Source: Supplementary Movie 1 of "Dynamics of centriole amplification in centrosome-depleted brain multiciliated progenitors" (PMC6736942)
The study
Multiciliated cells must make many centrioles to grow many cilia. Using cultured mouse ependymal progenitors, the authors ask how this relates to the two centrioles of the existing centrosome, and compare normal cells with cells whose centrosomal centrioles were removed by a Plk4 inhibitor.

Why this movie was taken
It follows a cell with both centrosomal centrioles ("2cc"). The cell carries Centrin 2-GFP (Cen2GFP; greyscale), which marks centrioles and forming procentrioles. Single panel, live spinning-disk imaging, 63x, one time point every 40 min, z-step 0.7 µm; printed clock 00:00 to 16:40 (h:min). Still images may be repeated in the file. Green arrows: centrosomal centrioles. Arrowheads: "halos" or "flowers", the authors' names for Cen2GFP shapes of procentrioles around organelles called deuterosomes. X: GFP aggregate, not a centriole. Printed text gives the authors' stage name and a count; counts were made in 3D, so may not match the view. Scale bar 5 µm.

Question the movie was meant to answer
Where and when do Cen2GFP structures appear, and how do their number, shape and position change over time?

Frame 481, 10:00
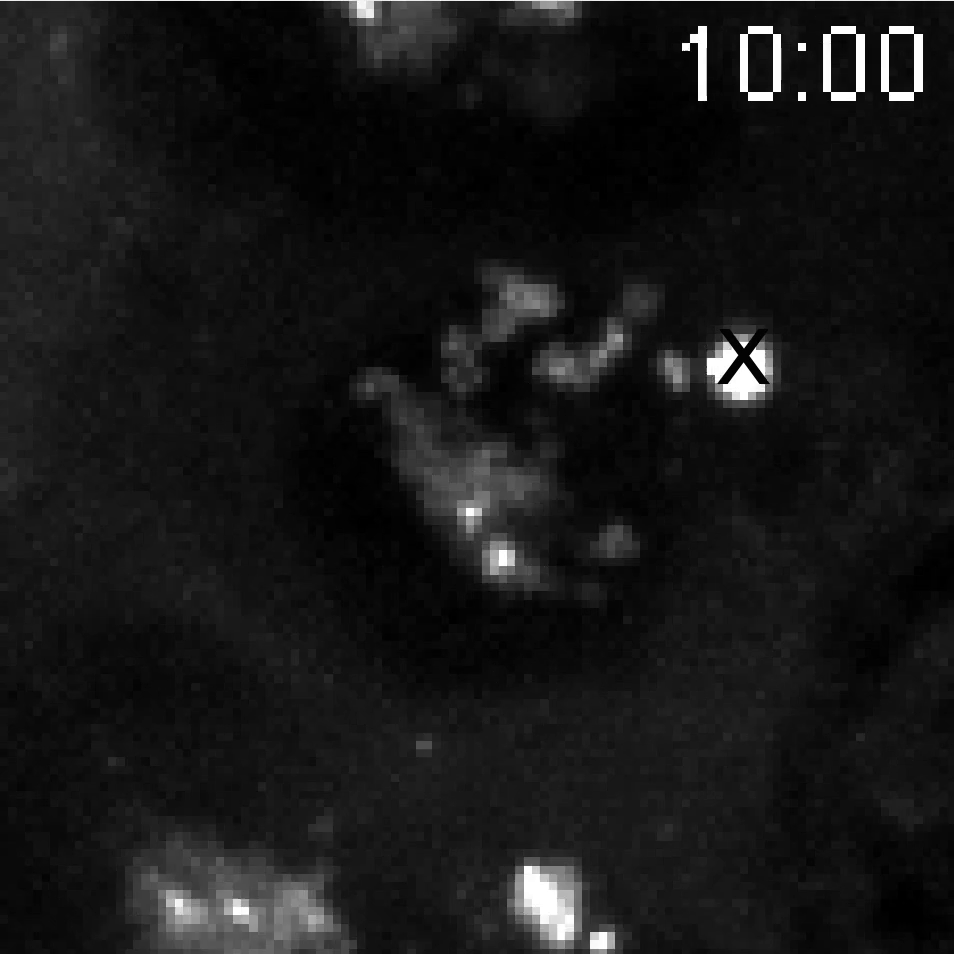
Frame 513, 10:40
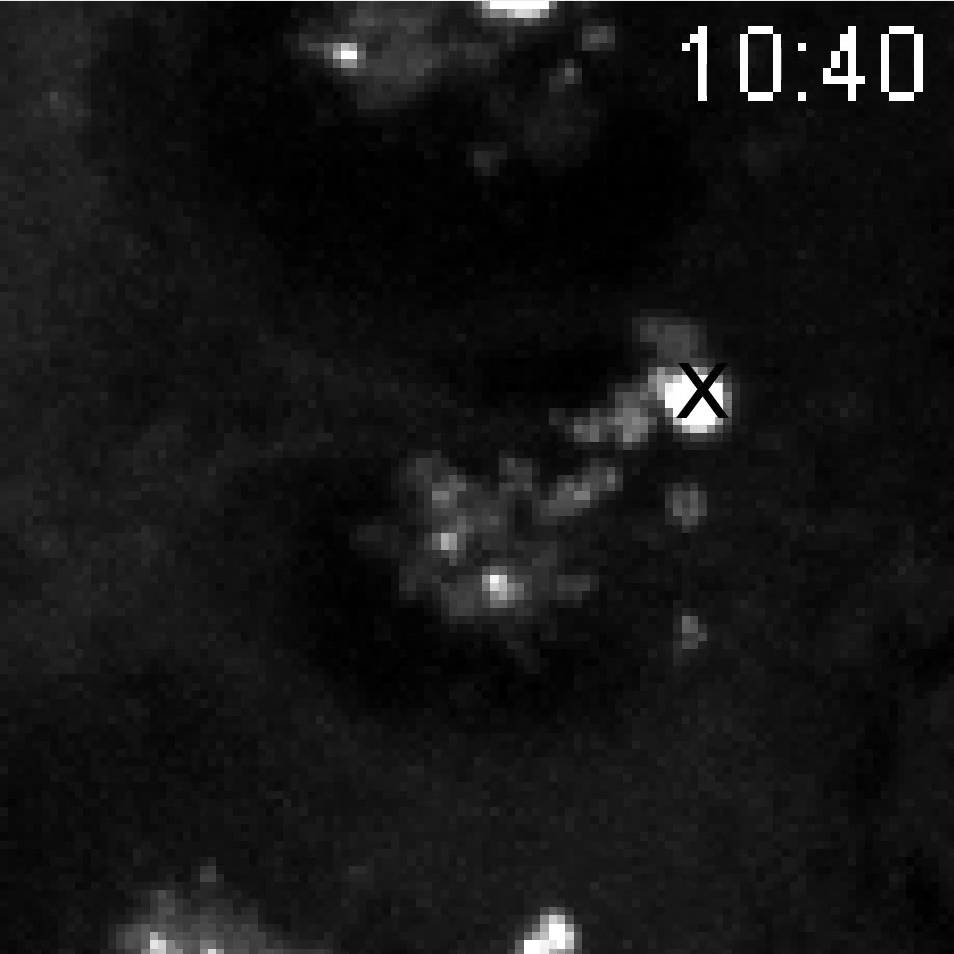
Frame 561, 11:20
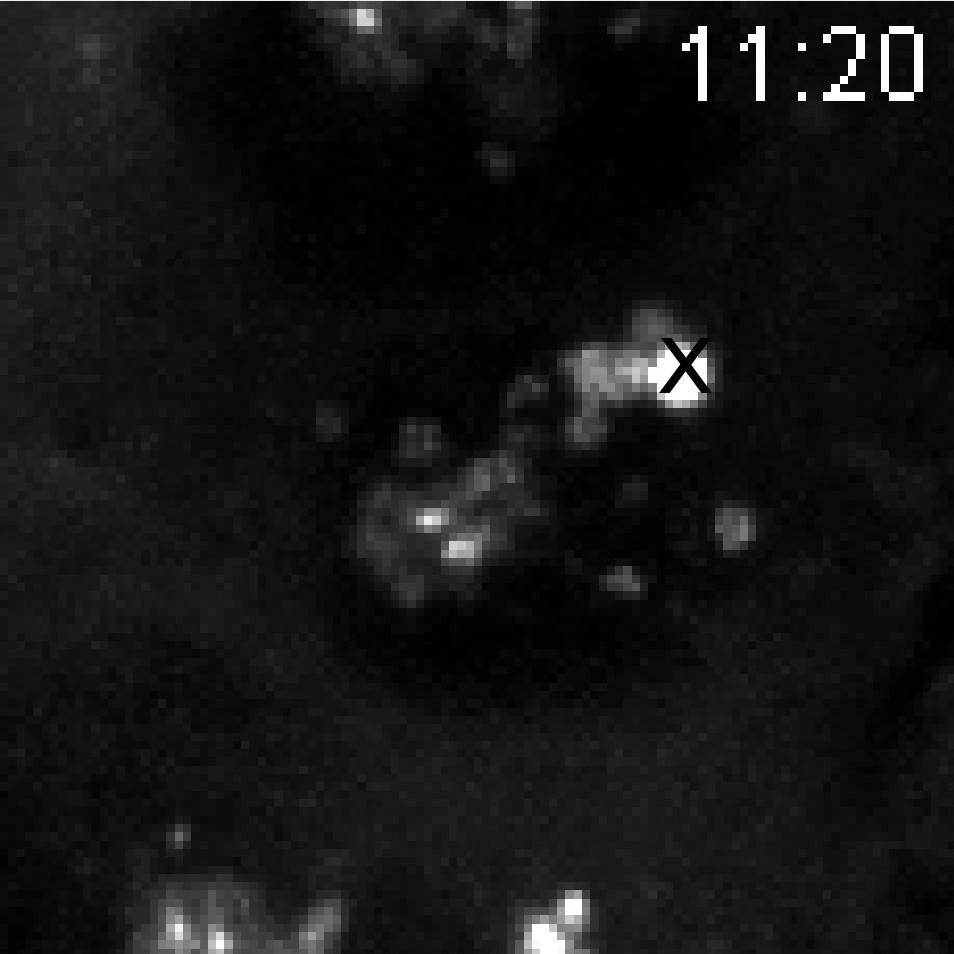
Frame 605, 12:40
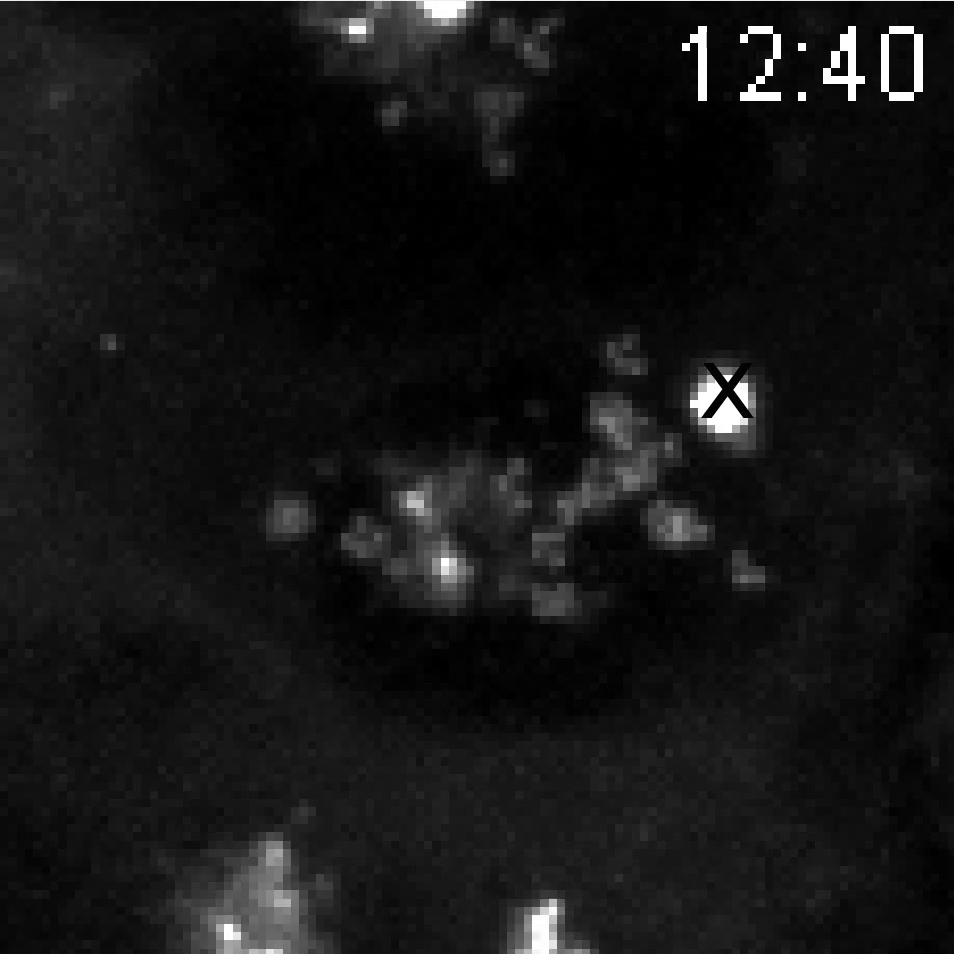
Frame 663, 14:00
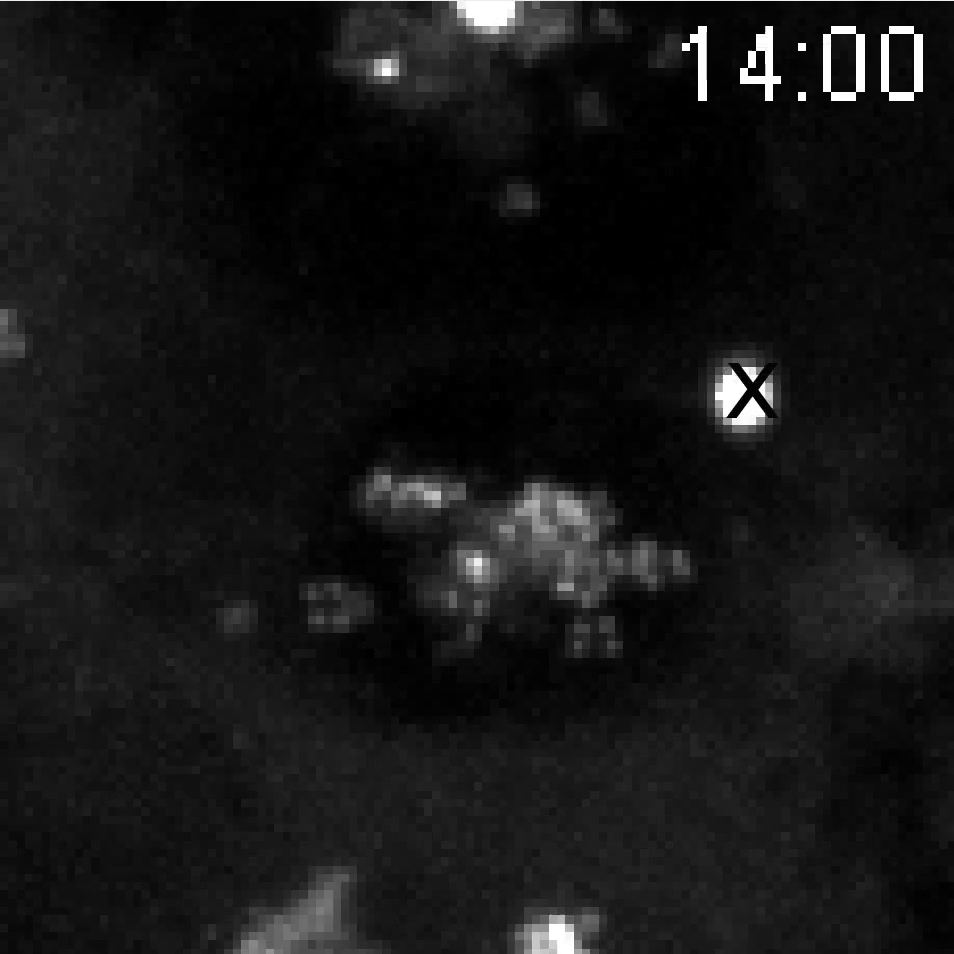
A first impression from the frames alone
Halo number reaches its final value about 4 h before synchronous growth starts. Seen: the printed 3D count is 14 halos at 09:20 and 14 flowers at 13:20, after rising from 1 to 14 in the preceding 9 h. Between these times the halos keep rearranging and their outlines become clearer, but no count is printed. Inference: net deuterosome production may stop well before growth phase, leaving a maturation or waiting period. A limiting component, or the slow build-up of a mitotic-like kinase signal, could set this delay. Balanced gain and loss would give the same equal counts.

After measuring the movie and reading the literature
Centriole cluster counts match before and during growth
In both example cells the authors print the same number of centriole-making clusters four to five hours before growth as at its start, but nobody counted in between and some counted clusters are very faint, so a true early stop is possible but not shown.

A brain progenitor turning multiciliated assembles clusters of procentrioles, seen as Cen2GFP halos, during amplification (A-phase); all then mature together as 'flowers' (G-phase). The first reader saw that this cell carried 14 halos at 09:20 and 14 flowers at 13:20, and inferred an early stop followed by a wait.

The test this needs, a 3D count at each time point in between, cannot be run: the file holds single-view stills. So the printed pair is confirmed, while the plateau is not. Equal printed counts occur in 2 of 2 cells; a plateau is demonstrated in 0 of 2.

In movie 1 my 2D count shows no upward trend from 09:20 to 13:20 (15, 15, 11, 13, 11, 16, 15). But it had already reached 14-15 at 06:40-07:20, when only 10 halos are printed at 06:40, so it would miss a few late additions. Two structures arrowed at 09:20 are faint, and one 'flower' at 13:20 has no lobes. Signal and lobed outlines rise at 12:40, so growth may start before its label and the gap may be 3 h 20.

Movie 2, a cell without centrosomal centrioles, prints 9 and 9 across 4 h 40. A closer look weakens this repeat. One of the nine structures arrowed at 22:00 is a faint dot, less than half as bright as the other isolated halos measured. A similar dot is still there at 26:00 and 27:20 and has not become a flower. If it is the same dot, eight large halos became nine flowers, though two halos at 22:00 look double and might already have made nine. The same cell also adds only one halo between 12:40 and 20:00, then three in two hours, so long pauses inside amplification do not mean a final stop. Halo brightness rises mostly before 22:00, so it does not specifically support a loading phase in the gap.

The source prints both pairs in Figs 1a and 4a, yet says arrest and growth coincide. Its count plots, 23 and 10 cells, show no level stretch I could resolve before flowers. Fig 2 shows centrosome maturation at the same transition without timing. The nearest related work describes a plateau in procentriole length before growth, not in cluster number. Al Jord 2014 and 2017 were not read.

I therefore rate sparse, difficult counting as somewhat likelier than a true early stop. A limiting component or a slow kinase signal is untested. Recounting the authors' 33 recordings, with a brightness threshold for what counts as a halo, and comparing the last gap with earlier gaps in the same cells, would settle it.

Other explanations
1. True early stop, with late A-phase spent loading existing clusters (about 30%, inferred). For: 14/14 and 9/9 printed; halos become clear rings by 24:40-26:00 in movie 2; isolated-halo signal medians about 950 (12:40), 851 (20:00), 1645 (20:40, one halo), 1309 (21:20), 1639 (22:00), 1694 (24:40), 1918 (25:20). Against: that rise is mostly before 22:00, so it precedes the supposed plateau; 1-6 halos each, identities unmatched, one 24:40 object only 224; radius and ring score nearly flat. The faint-dot result speaks against it in 1 of 2 cells.
2. Ordinary pause followed by an independent growth switch (about 25%). For: the 7 h 20 near-pause in movie 2. Against: none decisive. Needs gap statistics in many cells.
3. Balanced gain and loss, fusion or splitting (about 5%). Not seen; cannot be excluded at 40 min in 2D.
4. File artefact: excluded; all time points are distinct.

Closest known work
- PMC6736942 (source, opened): nearest. Same cell and endpoint counts; says the stop and growth coincide, measures no lag.
- PMC13142301 (passages opened): procentrioles form sequentially in A-stage, walls lengthen to a plateau near 150 nm, then lengthen again at A-to-G; stage transitions are controlled by the mitotic oscillator (CDK1, PLK1, APC/C). Same: a holding level before growth. Differs: procentriole length, not cluster number in time.
- PMC6504233 (passages opened): tracheal cells; deuterosomes peak at day 3, and a used-up limiting precursor is discussed as a way to stop. No single-cell timing.
- PMC12187940 (passages opened): Cen2GFP movies with A/G/D scoring rules; no halo counts.
- PMC6210342 (passages opened): review; nothing on a lag.
- Al Jord 2014 and 2017 did not appear in the searches and were not read.
Left as new: only the question whether the last cluster appears hours before growth. It is not established here.

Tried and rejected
- First spot and component counts, movie 1: counted overlay edges on annotated frames (38 and 43 peaks); discarded.
- Fine-texture score: rises only from about D-phase; uninformative for A-to-G.
- Automatic arrowhead count, movie 2: failed; labels and arrowheads read by eye.
- Automatic halo count across the movie 2 gap: failed its control (19 and 32 found where 9 is printed, arrowheads counted as spots). At the clean frames 25:20 and 26:00 it gave 12 and 10, compatible with 9 but not a test.
- Isolated-halo size and ring score, movie 2: nearly flat, no usable halos from 26:00 on.
- Matching the cell to a Fig 1c trace: no match.
- A probability for a 4 h gap from the mean rate, given in the first draft: withdrawn, because the rate is visibly uneven and the gap was picked after seeing it.

